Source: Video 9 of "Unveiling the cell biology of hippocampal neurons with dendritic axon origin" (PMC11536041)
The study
The authors use dissociated hippocampal neurons from embryonic (E18) rats to compare cells whose axon emerges from a dendrite (axon-carrying-dendrite, AcD, neurons) with cells whose axon emerges from the soma (nonAcD). The stem dendrite is the shared root from which the axon and the AcD branch. The axon initial segment (AIS) is a specialised region of the proximal axon.

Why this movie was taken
It is part of a set following different cargoes through the AIS. Neurons express LAMP1-mCherry from a virus, marking endolysosomes (dark on a light background). They were imaged live at 10-11 days in vitro by TIRF/oblique illumination, about 3 frames per second. Panel A: AcD neuron; panel B: nonAcD neuron. Black arrowheads: AIS (identified by a neurofascin antibody live label, not shown here); pink arrowhead: stem dendrite. The printed clock runs 00:00 to 00:59, apparently min:s. Some neurons had the AIS photobleached before recording; whether these did is not stated. Scale bar 10 µm.

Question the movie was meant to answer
How do LAMP1-labelled organelles behave in and around the AIS in each of the two neuron types?

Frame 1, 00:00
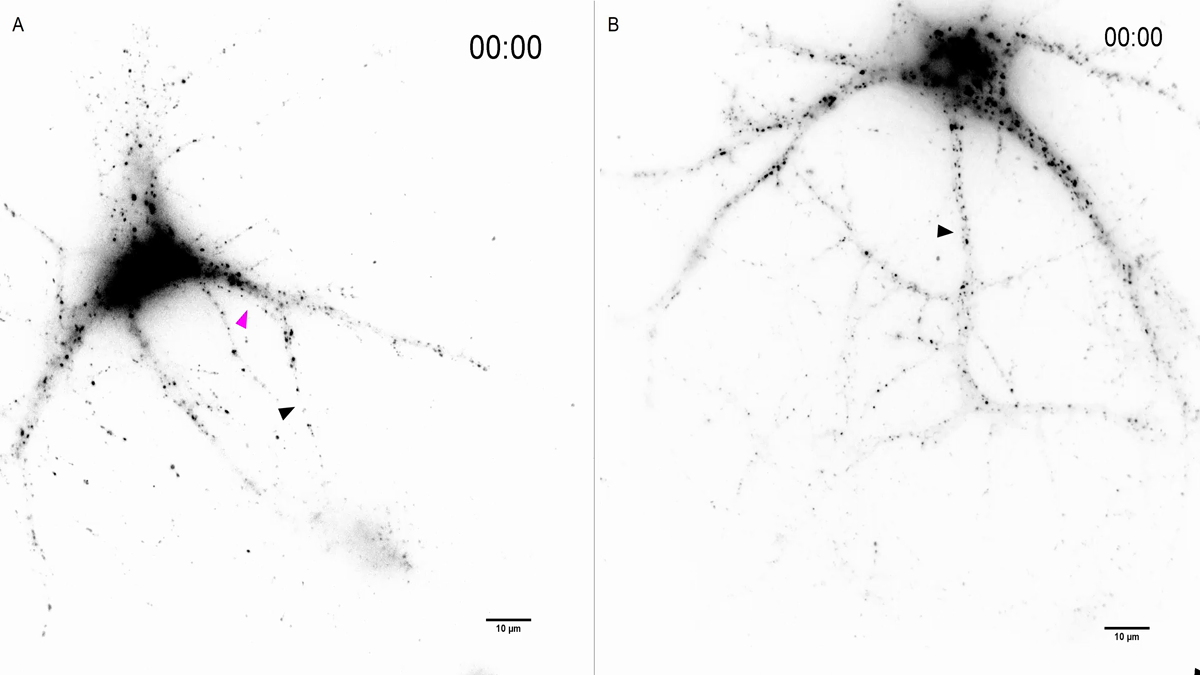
Both neurons are keeping their endolysosomes spread through every compartment, and the movie asks how these organelles cross the AIS, the gateway between the somatodendritic domain and the axon. From other work, kinesins recruited through BORC-Arl8 carry LAMP1 organelles outward and dynein brings maturing, cargo-laden ones back toward the acidic, degradative pool near the soma. Axonal microtubules point plus-end-out while dendritic ones are mixed, and the AIS, built on ankyrin-G with spectrin and actin, restricts some cargoes. LAMP1 also marks late endosomes and some biosynthetic carriers, so not every punctum is a degradative lysosome.

In the AcD neuron, axonal traffic must share the stem dendrite with dendritic traffic before turning into the axon. Endolysosomes crowd that stem, and several large ones cluster in the first stretch of axon beyond the branch point, with smaller, sparser puncta near the AIS arrowhead. In the nonAcD neuron the axon leaves the soma directly, and puncta line it from its base past the AIS into its branches. Both somata hold the densest pool, although the AcD soma is too bright to resolve individual organelles.

A single frame cannot separate moving from parked organelles, so the AcD cluster could be stalled, docked or in transit. The different spacing may simply reflect these two cells.

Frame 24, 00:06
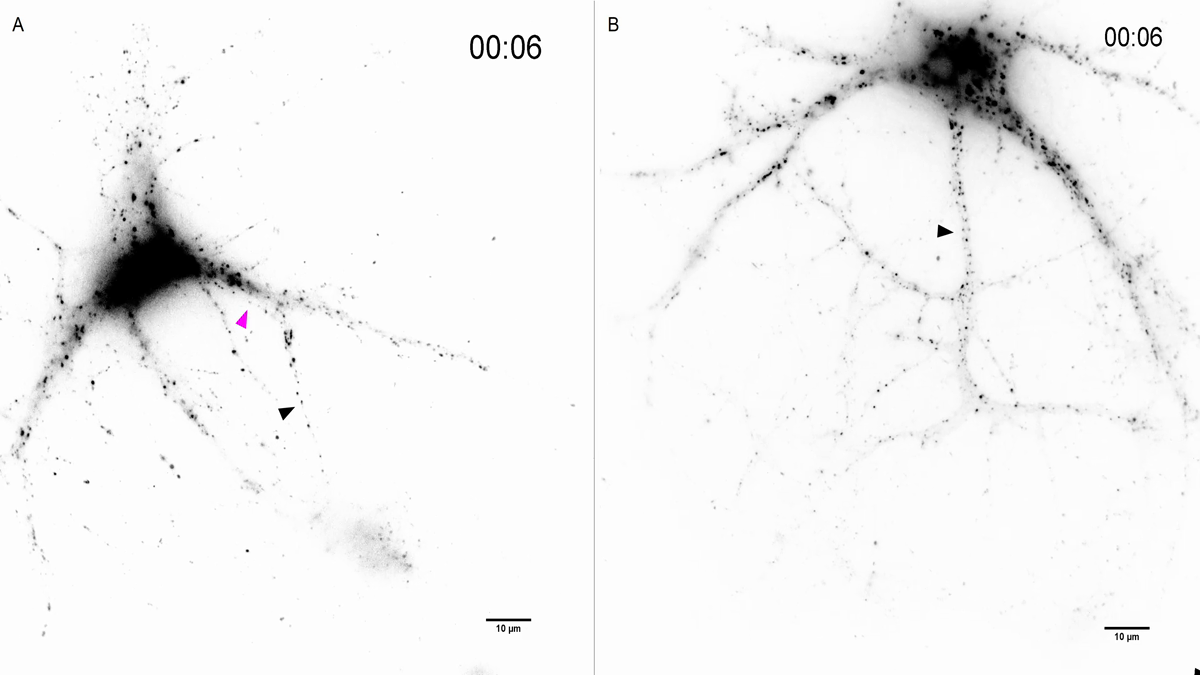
Endolysosomes are already passing the AIS arrowhead in both neurons, in opposite directions, while most of the larger ones stay parked. Each organelle is probably either held in place or pulled by motors at a given moment, so the two states sit side by side in the same axon.

In the AcD neuron, a small carrier starts about 4 µm beyond the arrowhead and runs toward the soma at about 0.9 µm/s, ending just on the soma side of it. Dynein on plus-end-out axonal microtubules would explain that direction. The cluster in the first stretch of axon and the large organelles in the stem dendrite barely move.

In the nonAcD neuron, a carrier leaves the dark organelle just past the arrowhead and runs outward about 7 µm at roughly 1.6 µm/s, close to the 1.5 µm/s known for outward LAMP1 carriers in the proximal axon of cultured hippocampal neurons (PMC7478246). Its speed and direction fit kinesin. The dark organelle stays behind, so the carrier either split from it or had been lying on top of it.

Tethers, ER contacts or balanced motors could hold the parked organelles; the movie does not report which.

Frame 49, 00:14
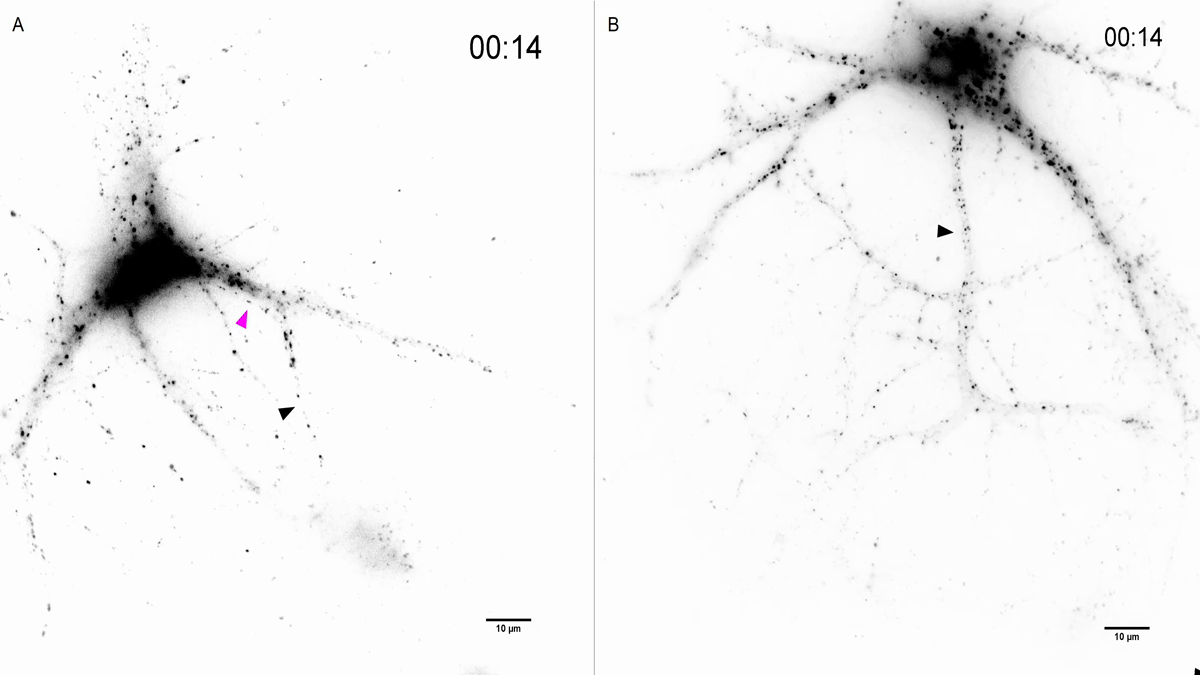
An endolysosome completes a run from beyond the AIS arrowhead to the held group in the AcD axon, so a carrier can travel inward past parked neighbours. It covers about 13 µm in 13 s, counted from its start in the previous interval, passes a parked organelle on the soma side of the arrowhead and ends at the outer edge of the group. The parked organelle shifts about half a micrometre as it goes by, perhaps through brief contact.

Within the group, one of the darkest organelles starts creeping outward while the others hold. Well beyond the arrowhead, the distinct new organelle has come in from the distal axon, moving slowly toward the soma at about 0.4 µm/s.

In the nonAcD neuron, the earlier outward carrier reaches about 18 µm past the arrowhead, and a second one approaches the arrowhead from the soma side. The large organelle beside the arrowhead is the one seen earlier just beyond it, now drifted about 2 µm toward the soma. Fast outward runs and slow inward drift therefore occur together, as expected if kinesin and dynein are both available and each organelle has its own balance.

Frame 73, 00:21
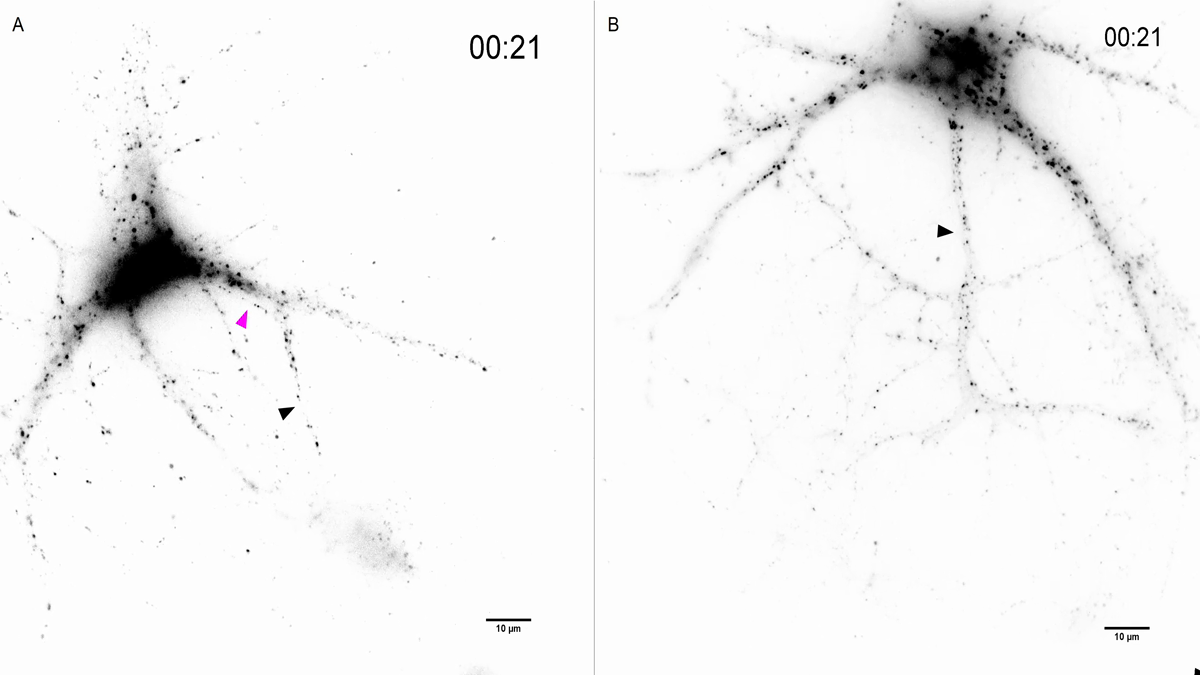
An endolysosome leaves the held group of the AcD axon, direct evidence that holding is reversible. The dark organelle that was creeping outward speeds up to almost 1 µm/s and meets a parked organelle at about 12 µm from the branch point. About a second later a paler, elongated one emerges on the far side and heads for the AIS. It may be the same organelle, a part that split from it, or one that had been waiting there. A smaller punctum also runs outward over this stretch, so the string of puncta toward the arrowhead is at least partly outward traffic, probably driven by kinesin.

Beyond the arrowhead, dark organelles from the distal axon move toward the soma, covering about 2.5 µm and speeding up by the end. Outward and inward carriers are now converging on the AIS.

In the nonAcD neuron, two carriers run outward past the arrowhead at about 1.4 µm/s in turn, and the large organelle drifts inward past it by 2-3 µm. The stretch beyond looks sparse in a single view because carriers cross it quickly, not because they are kept out.

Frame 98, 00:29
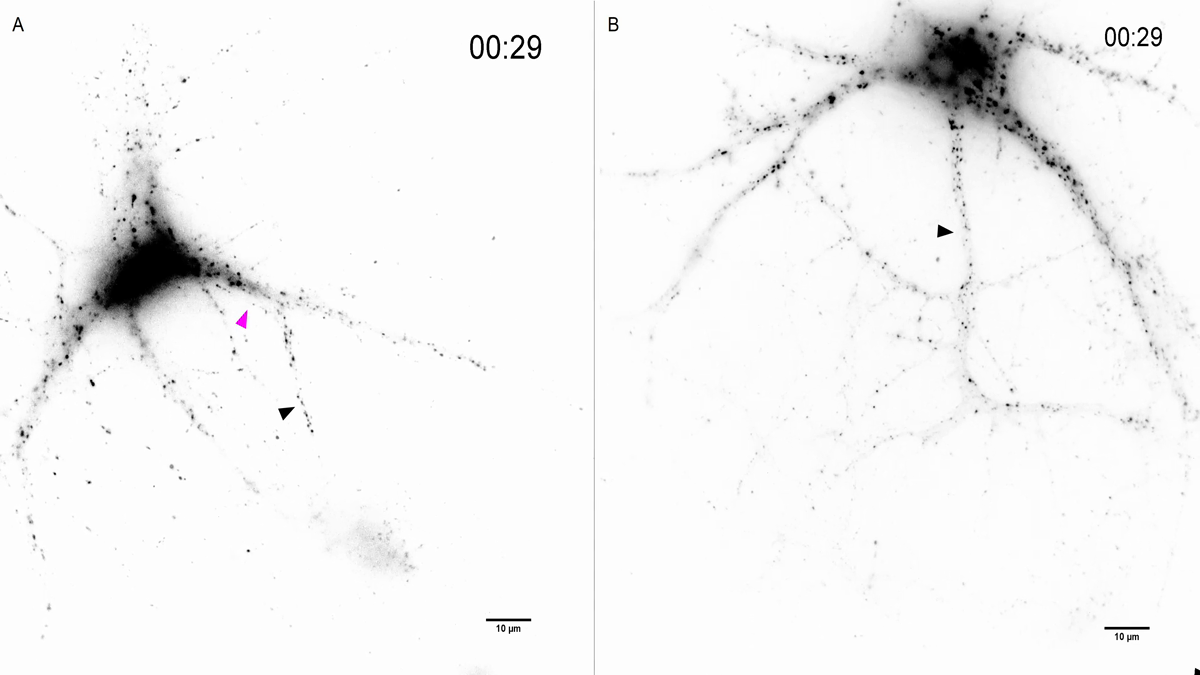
Endolysosome traffic in the AcD axon now runs both ways toward the AIS arrowhead, and only some of it stops. The darkest inward organelle travels about 3.5 µm, at roughly 0.8 µm/s before slowing, then parks 5-6 µm beyond the arrowhead. A second dark one separates from it and keeps going at about 0.9 µm/s, ending less than 2 µm from the arrowhead. A fainter one passes the arrowhead toward the soma at about 1.2 µm/s. The direction fits dynein on plus-end-out microtubules, and because neighbours part ways, the stop looks like a property of one organelle and its attachments, not a barrier at that spot.

From the other side, the elongated organelle that emerged from the held group advances about 6 µm and stops just short of the arrowhead's level only because the interval ends. The rest of the group stays near the branch point.

In the nonAcD neuron, two carriers run outward beyond the arrowhead for 7-8 µm each, and a large one leaves the crowded base of the axon and moves about 5 µm outward. Most of the larger organelles at the base remain parked.

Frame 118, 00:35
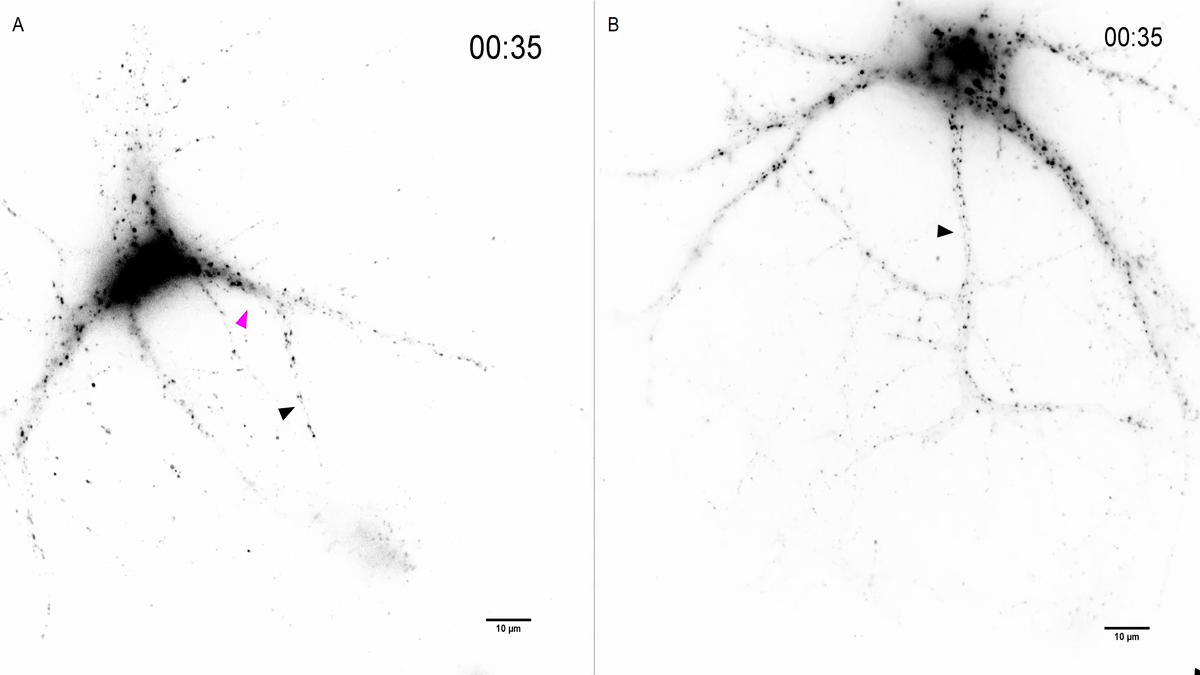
Endolysosomes cross the level of the AIS arrowhead in both directions in the AcD axon, about two seconds into this interval. The dark inward carrier goes from about 2 µm beyond the arrowhead to about 2.5 µm on the soma side. The paler, elongated outward one from the held group goes from 2 µm on the soma side to about 4 µm beyond. They overlap at the arrowhead for a moment, so a swap or a double reversal cannot be fully excluded, but the dark one stays compact and the outward one stays paler, and both keep their course, which favours passing. The AIS therefore lets these organelles through in both directions, probably on parallel microtubules with kinesin and dynein working on different cargo.

The inward organelle that parked earlier does not follow. It slips 1-1.5 µm outward, as if loosely tethered or held between opposing motors.

In the nonAcD neuron, the large carrier from the axon's base moves on to about 13 µm from the soma, and an organelle that had paused beyond the arrowhead resumes its outward run. Many organelles at the base still hold.

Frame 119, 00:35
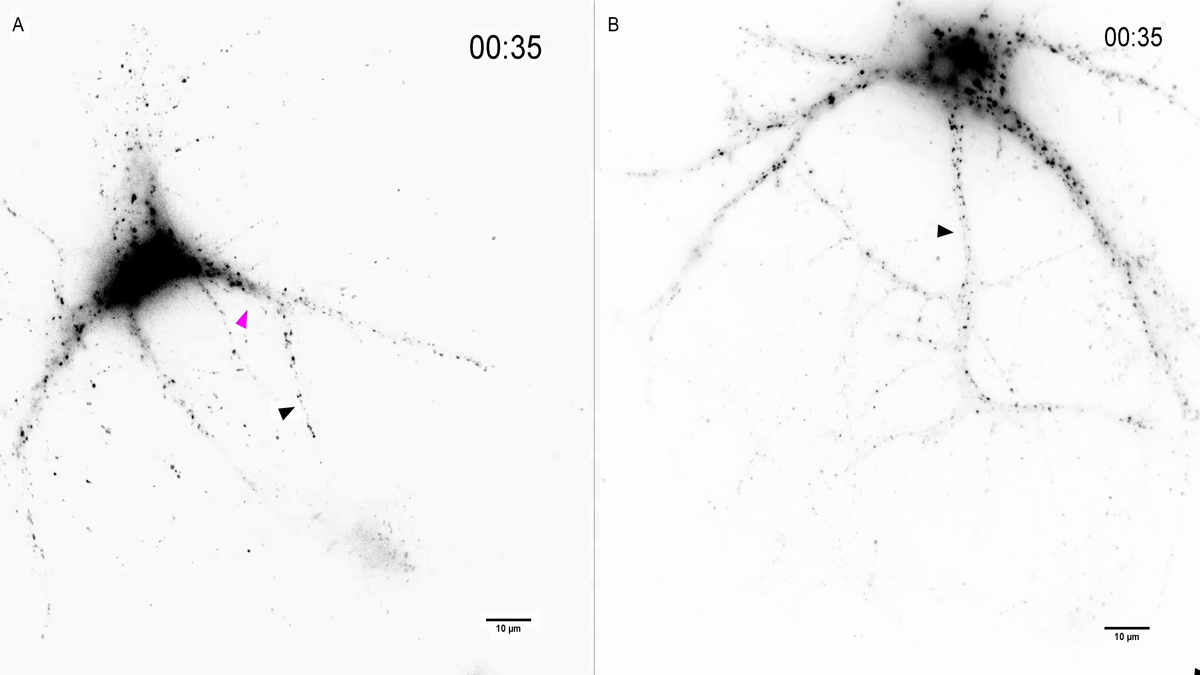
The endolysosomes separate into parked and moving ones even within a fraction of a second, though the clock has not advanced. In the AcD axon, the parked organelle past the AIS arrowhead and the darkest ones in the held group keep their places to within about 0.1 µm, while the carrier that has just passed the arrowhead edges about 0.2 µm toward the soma. In the nonAcD neuron, the large carrier on its way from the axon's base advances about 0.4 µm outward, whereas a parked neighbour a few micrometres ahead does not move.

Steps of this size are what a run at about 1 µm/s predicts between consecutive images, but one step is close to the uncertainty in a punctum's position. The directions rest on the longer runs before this moment. The stillness of the rest adds little about tethering, because a brief motor pause would look the same.

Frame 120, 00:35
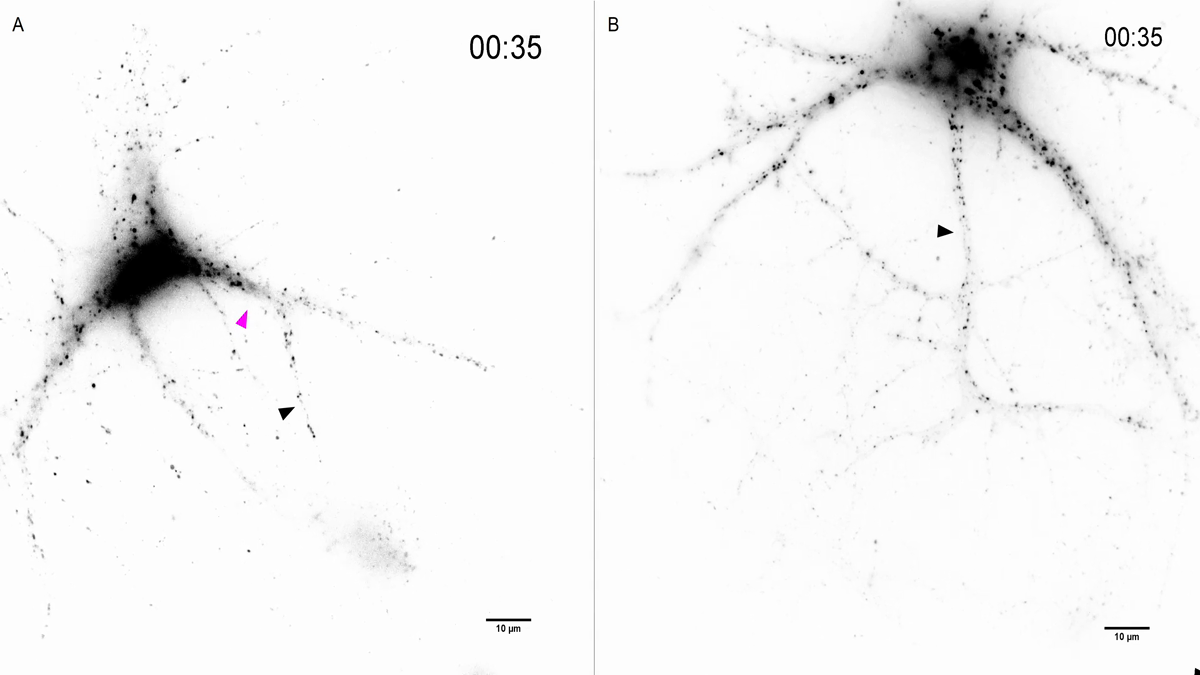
The same endolysosomes are in motion and the same ones are parked, with the clock still at 00:35. In the nonAcD neuron, the carrier from the axon's base gains another 0.3 µm, so its two consecutive steps agree in direction and amount to roughly 1 µm/s outward, a speed that fits kinesin. In the AcD axon, the inward carrier lies beside a parked organelle on the soma side of the AIS arrowhead and makes no measurable step, which may be a momentary slowing or simply the two puncta blurring together. The parked organelles beyond the arrowhead, in the held group and in the stem dendrite all hold. The slightly paler background around the AcD neuron is an image-wide brightness change, not loss of LAMP1 from its organelles.

These organelles share one axon within a few micrometres, so whatever parks some of them acts on individual organelles. The useful test is whether the inward carrier, now past the arrowhead, goes on to reach the held group.

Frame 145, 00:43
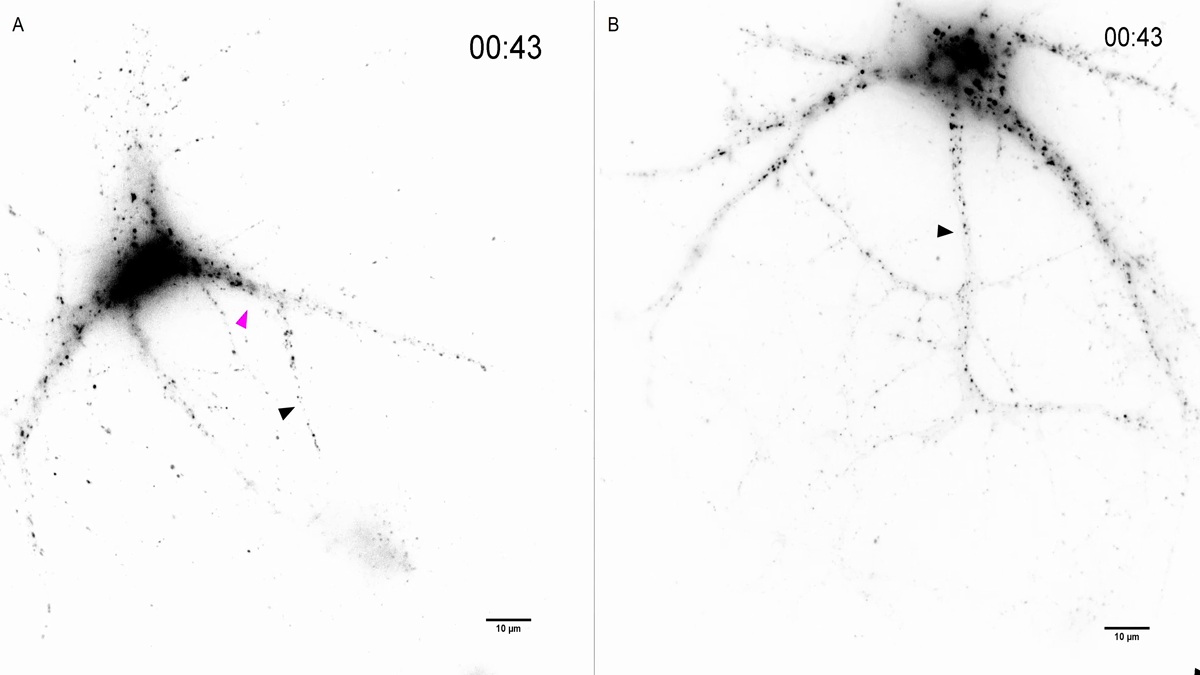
The inward endolysosome that passed the AIS arrowhead reaches the outer edge of the held group in the AcD axon. It pauses for about a second on the way and ends a run of about 14 µm in 17 s. The group therefore gains organelles returning from the axon as well as losing some outward, so it behaves more like a stopping place than a fixed plug.

The file beyond the arrowhead lengthens because the outward, elongated organelle has moved through its parked members and now leads, about 9 µm past the arrowhead, at an average near 0.6 µm/s. The parked ones only shift by half a micrometre or so. This is net outward transport, probably by kinesin, beside organelles that stay held.

In the nonAcD neuron, the distinct punctum close to the arrowhead is the carrier that left the axon's base. It has covered nearly 12 µm in these eight seconds, about 1.5 µm/s. Farther out, a dark organelle that has rounded the distal bend from a branch heads toward the soma at about 0.7 µm/s. Other large organelles still line the base.

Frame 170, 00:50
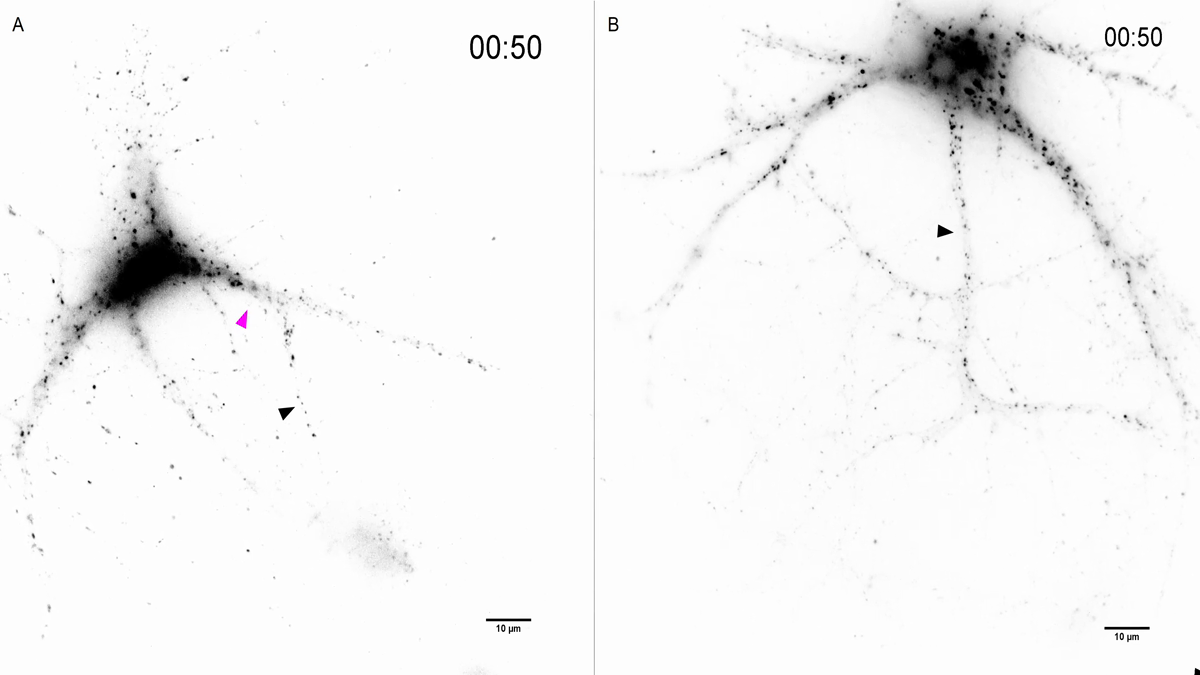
The outward endolysosome in the AcD axon keeps going, so it is a real departure into the axon. It travels about 5 µm more, to some 14 µm beyond the AIS arrowhead, before it becomes too faint to follow. From the point where it emerged beside the held group it has covered about 24 µm in 29 s, with the arrowhead in between. The AIS limits are not shown, but that length makes it likely that most of the AIS was crossed.

The puncta now spaced between the parked organelle and the arrowhead are new inward carriers. One starts at the parked organelle, runs about 6.5 µm and pauses for about two seconds at the arrowhead before moving on. A second follows more slowly. Short pauses in the AIS are thus compatible with passage.

In the nonAcD neuron, the carrier from the axon's base passes the arrowhead and reaches about 10 µm beyond it at roughly 1.5 µm/s. It has crossed about 34 µm of axon from the base. The arrowhead is left without its bright punctum because the organelle moved through, not because it faded.

